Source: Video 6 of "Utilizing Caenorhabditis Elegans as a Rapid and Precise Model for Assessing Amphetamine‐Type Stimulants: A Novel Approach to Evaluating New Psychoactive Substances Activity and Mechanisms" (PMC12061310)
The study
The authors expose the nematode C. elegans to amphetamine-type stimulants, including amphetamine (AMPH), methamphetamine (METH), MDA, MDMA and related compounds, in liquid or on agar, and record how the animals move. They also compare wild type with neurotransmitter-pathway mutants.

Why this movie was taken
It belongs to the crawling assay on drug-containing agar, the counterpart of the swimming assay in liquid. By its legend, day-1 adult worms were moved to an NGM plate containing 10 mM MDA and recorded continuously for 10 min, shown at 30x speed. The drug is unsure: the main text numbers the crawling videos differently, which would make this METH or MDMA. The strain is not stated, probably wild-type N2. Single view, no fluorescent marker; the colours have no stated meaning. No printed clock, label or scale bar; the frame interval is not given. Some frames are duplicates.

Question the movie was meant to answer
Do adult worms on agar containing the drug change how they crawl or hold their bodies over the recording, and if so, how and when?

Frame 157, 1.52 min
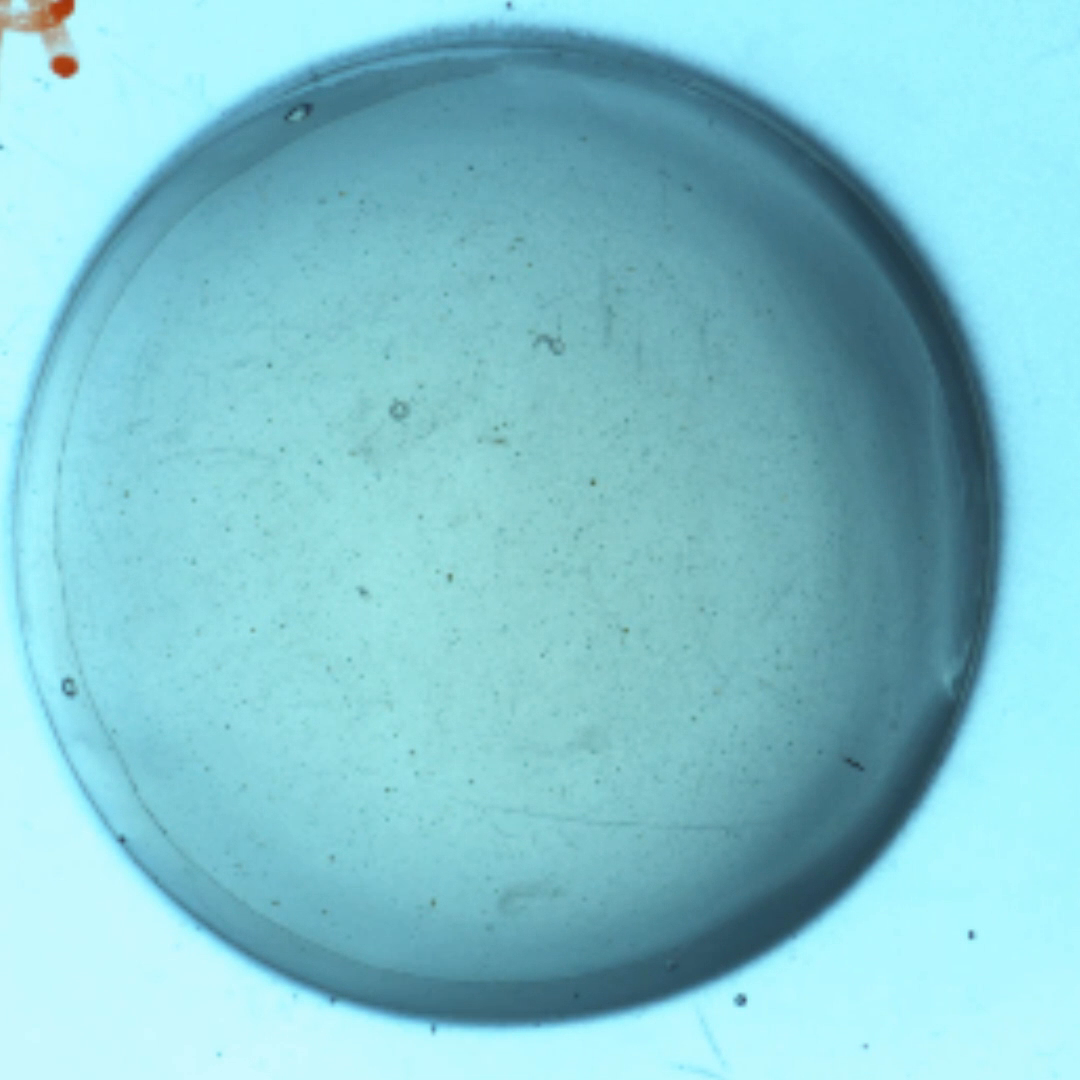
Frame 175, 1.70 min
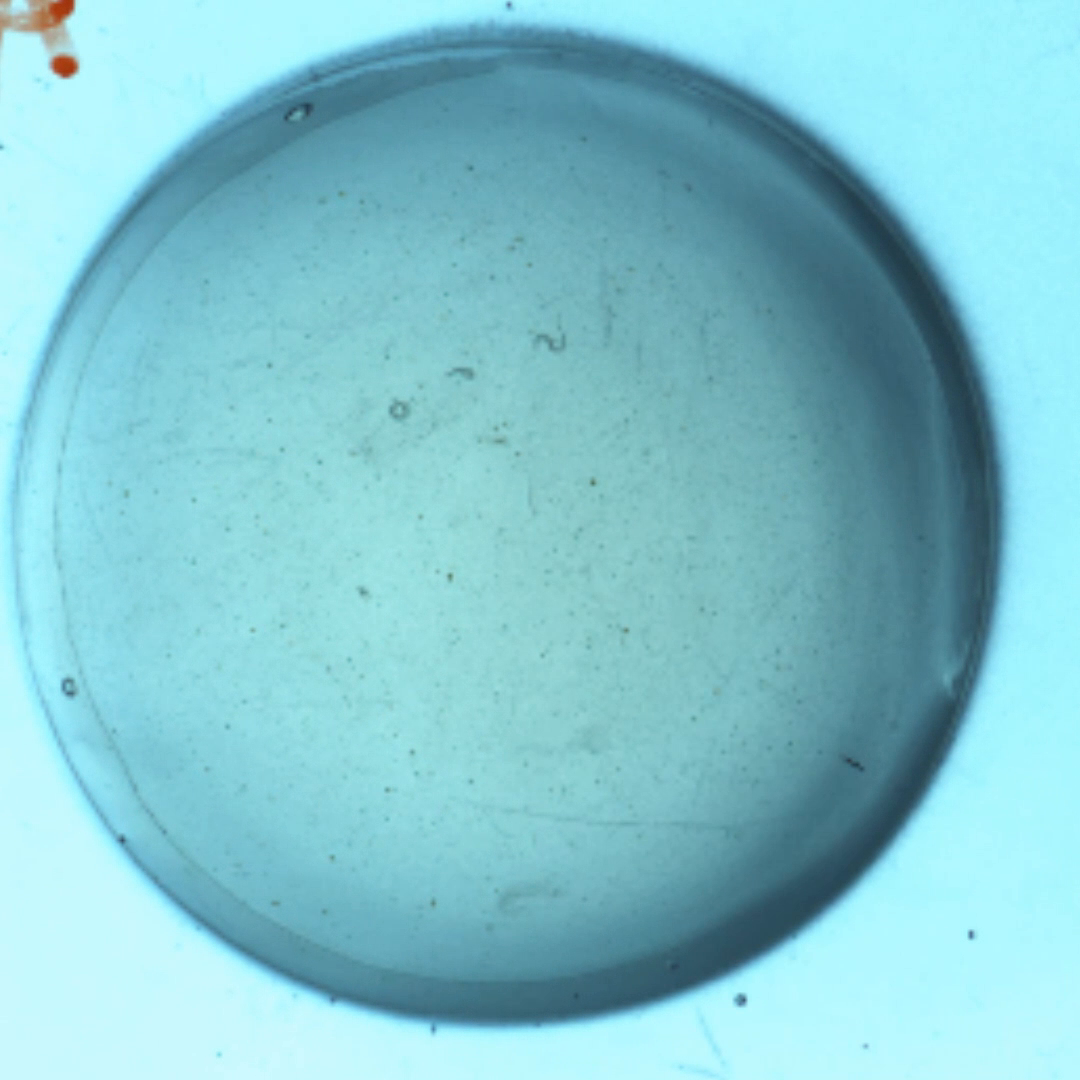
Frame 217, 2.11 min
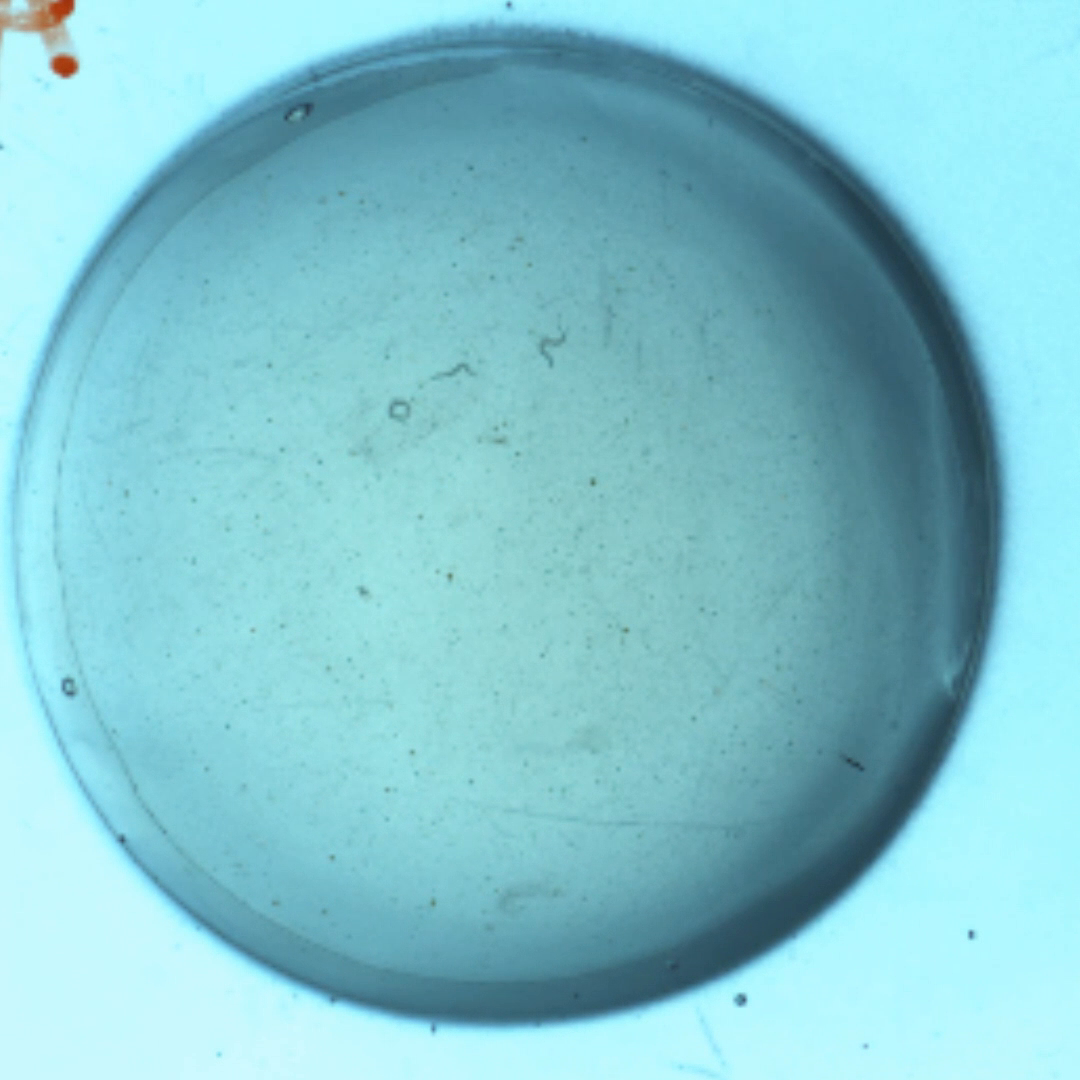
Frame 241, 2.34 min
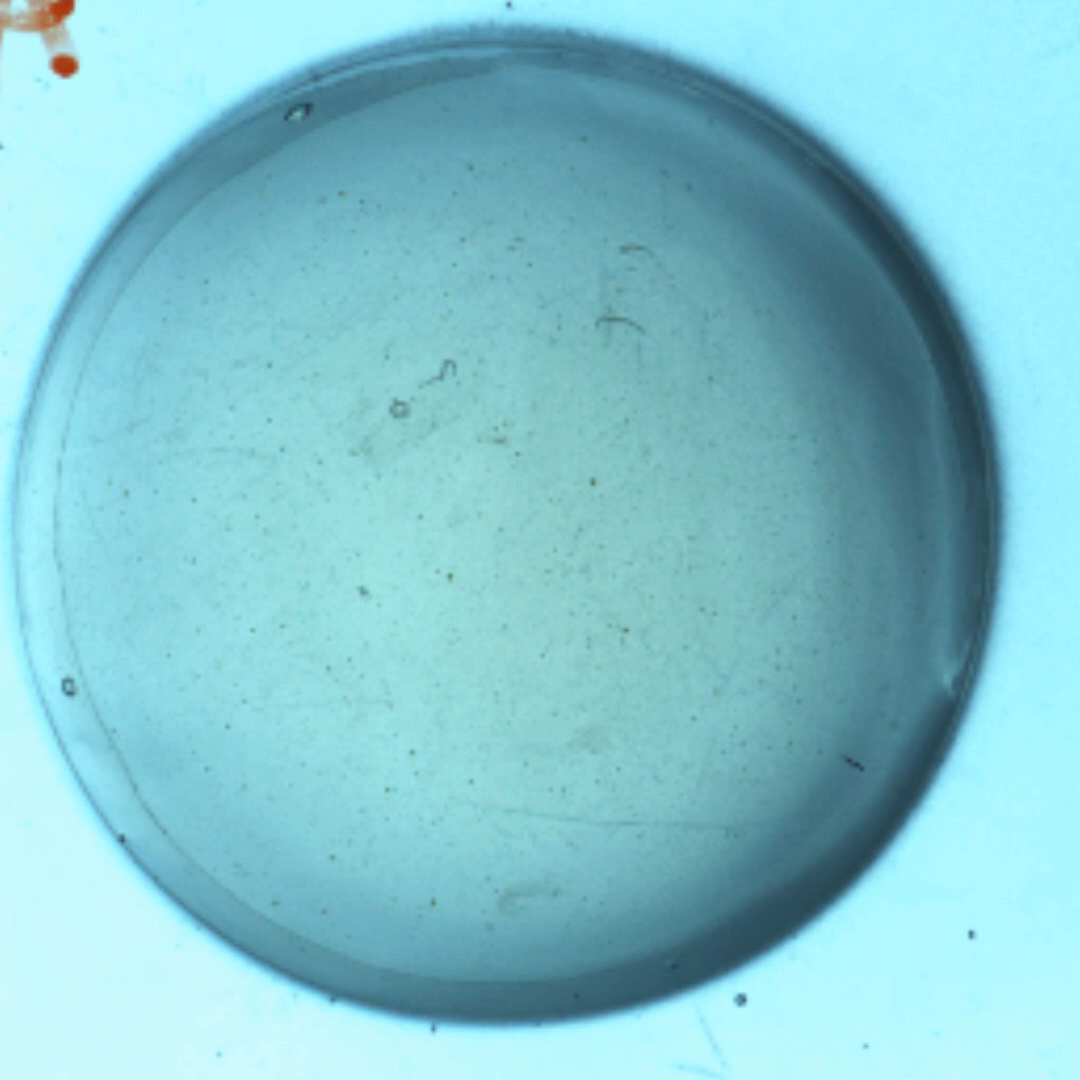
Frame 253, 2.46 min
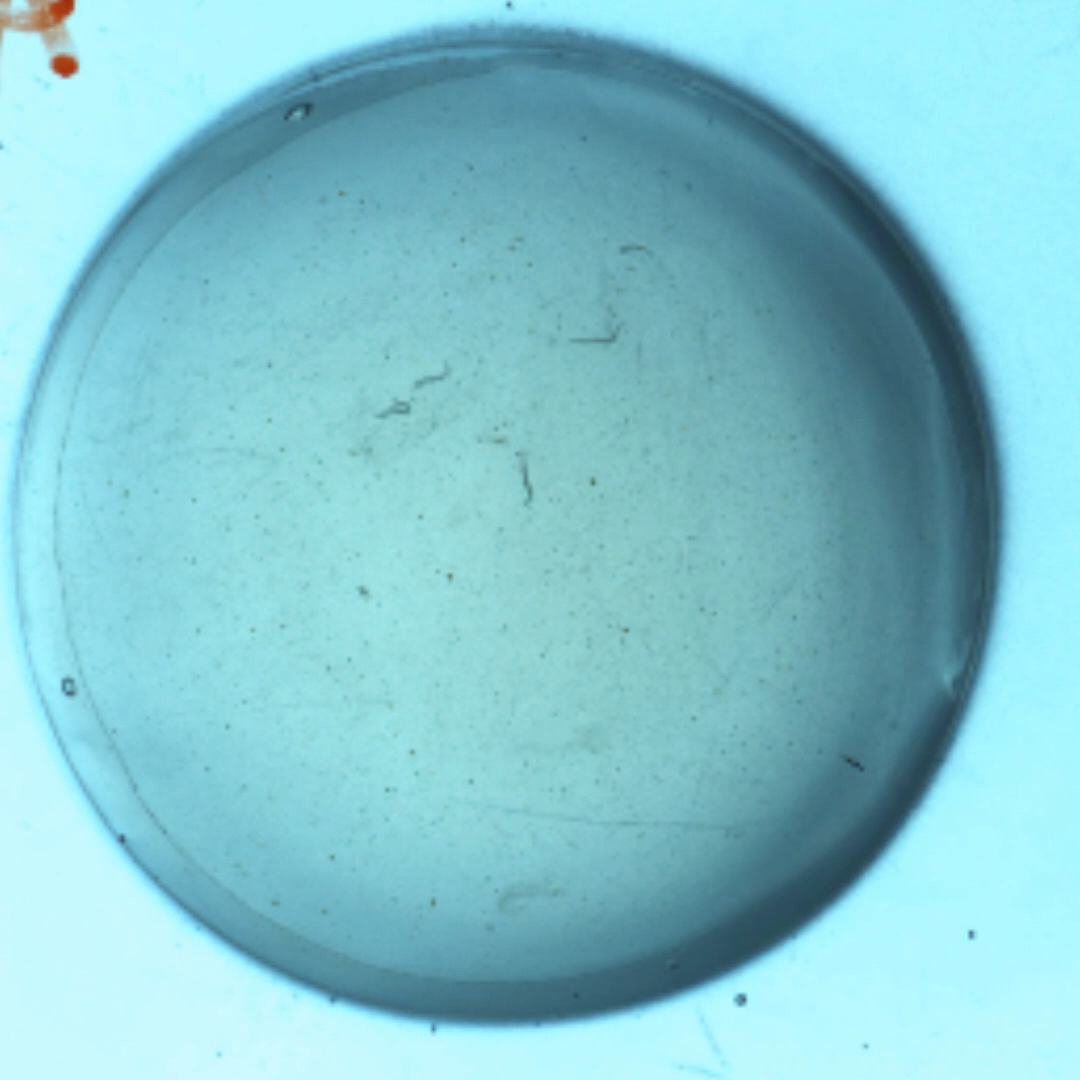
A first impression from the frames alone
A post-reversal deep turn holds as a closed coil for about a minute, then opens within seconds. Seen: after vigorous crawling and a backward run, the former leading end curls in at about 1.3-1.4 min. The body is a closed ring at 1.42-2.34 min, starts opening at 2.46 min and is extended by 2.56 min. Known: an omega turn normally reopens within seconds as the worm crawls on. Inference: the turn program starts normally but its termination stalls, perhaps through prolonged tyramine or other amine inhibition of opposing motor output. The fast opening argues against locked muscle. This begins under a minute after landing, so it may be an early drug phase distinct from the later stillness.

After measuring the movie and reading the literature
Drugged worm holds a tight coil one minute
On amphetamine-type drug agar one worm backed up, curled into a ring for about a minute, shifted inside it and then crawled out; long-held rings appear in the paper's three other crawling movies too, but with no drug-free agar movie the cause is untested.

No drug-free agar movie and no mutant on agar exist here, so cause and mechanism are untested. What follows is description plus inference.

The event is real, in one worm of six. Worm 2 lands at about frame 66, crawls away, backs up over frames 121-131, and its former leading end curls under at 133. The body is a closed ring from about frame 142 to 247, roughly 63 s, and is extended by about 260. A turn on plain agar normally reopens within seconds (established knowledge; I found no duration in the passages read).

Two details change the picture. First, the ring is not frozen. Movement is near noise for the first half-minute (1.58 grey levels against about 1.2; mostly 3.6-8.7 when crawling), then the hole widens and the worm suddenly re-tightens at 231-235, about ten seconds before it leaves. This argues against locked muscle, against constant circling, and against a single motor phase simply stuck. Second, both the re-tightening and the exit follow pick activity within seconds. Earlier visits did not open the ring, so a trigger is possible but unproven.

Long-held coils occur in three of three other crawling movies: one ring for about 220-260 s in S5, one for about 465 s in S7 and two for about 270-350 s in S8, each closed in every still sampled. By eye, rings make up about 8 of 10 worms at the end of S7 and 8 of 9 objects in S8, but only 2 of 8 in S5, and one loop of six in this movie. Against my reading, no long closed ring elsewhere was clearly seen to reopen. Short ones reopen in S5, and one part-coiled S7 worm opens and recoils. The full sequence therefore stands on one event.

The paper describes crawling paralysis as neck-locked and head-straight, and mentions no coils in the passages read. The Fig. S2 plot could not be seen. Text and legends disagree on which drug is in which movie: if the text is right, S7 and S8, said not to show the abnormal crawling, are the ones dominated by coils; if the legends are right, those are METH and MDMA.

Tyramine through SER-2 supports deep ventral turns, and exogenous tyramine immobilises worms, so the proposed mechanism is plausible, but nothing here tests it. The deciding test is vehicle agar with the same handling, scoring coil duration and what precedes and ends each coil. I rate this a modest, real, single event within a probable but uncontrolled drug phenotype.

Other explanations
1) Stalled omega-turn termination through tyramine/SER-2. FOR: the coil follows a reversal and the former leading end curls; exogenous tyramine immobilises worms partly through SER-2, and SER-2 facilitates deep ventral turns. AGAINST/UNTESTED: ventral side not resolvable; no mutants on agar; coils elsewhere not shown to follow reversals; widening and re-tightening do not fit one frozen phase. About 12%.
2) Handling or agar surface. FOR: no vehicle control; re-tightening and opening both follow pick activity within seconds; the other looped worm in this movie (442,560) is looped in the first frame after the pick releases it. AGAINST: in S7/S8 many coils persist for minutes. About 20% as main cause; about 30% that the pick triggered the opening.
3) Continuous circling inside the ring. FOR: movement slightly above noise throughout. AGAINST: 1.58 versus crawling mostly 3.6-8.7; the angular profile has fixed bands. Slow sliding not excluded. About 10%.
4) Locked muscle. AGAINST here: the ring re-tightens and opens in seconds. It remains possible for the still S7/S8 rings (two S7 ring windows 1.28, near noise). About 3% for this worm.
5) Duplicate or spliced frames. AGAINST: no zero-difference decoded frames; a neighbouring worm moves meanwhile. About 2%.
These overlap and do not sum to one.

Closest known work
Nearest opened: PMC12061310 (source): same movies; reports neck-locked, ventral-dorsal crawling paralysis. Left as new: held rings, their duration and one full reopening, none named in the passages read.
PMC3614513 (opened, passages): SER-2 promotes deep ventral omega turns after reversals, and exogenous tyramine immobilises worms on agar within minutes. Same: reversal, deep turn, amine paralysis. Differs: passages read report no minute-long coil and no amphetamine.
PMC5030097 (opened, passages): omega and delta turns include self-overlapping coils. Same: coiled shape. Differs: drug-free turns; no duration found in the passages read.
PMC6010301 (abstract only): trp-1/trp-2 in SMDD and head steering.
PMC6062986 (abstract only): tyramine, GABA neurons, omega turns.
PMC2691951 (abstract only): acute cocaine alters worm locomotion through serotonin.
Source ref. 23 (MDMA: head locked straight, continuous ventral crawling) was not found in the search; known only through the source's sentence. It could already describe coiling.

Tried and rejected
CORRECTED on re-reading my own results: (a) the 177 s detector track in S5 at (817,227) is not a worm; no worm is there in the sheet and it recurs at the same spot, so it is probably debris. (b) The S5 loop at (664,354), 150 s by detector, was first called reopening; another worm reaches it near frame 751 and a ring is still there at 797, so reopening is not shown.
DETECTOR LIMITS: it misses tight rings (most of the S5 ring at 598,305), breaks up long coils, and picks up debris and a bubble (S7 at 328,405). It was not used as a worm count.
Other checks: no zero-difference decoded frames; a first crop missed the ring; no steady rotation in the angular profile; tap-triggered opening left open. The first reader's "early phase distinct from later stillness" is not supported: coils start near landing in S8 and also form the end state in S7 and S8.
COULD NOT RUN: vehicle agar, ventral/dorsal scoring, mutants, the Fig. S2 plot; the tool budget was spent before event-by-event scoring of coils in S5, S7 and S8.

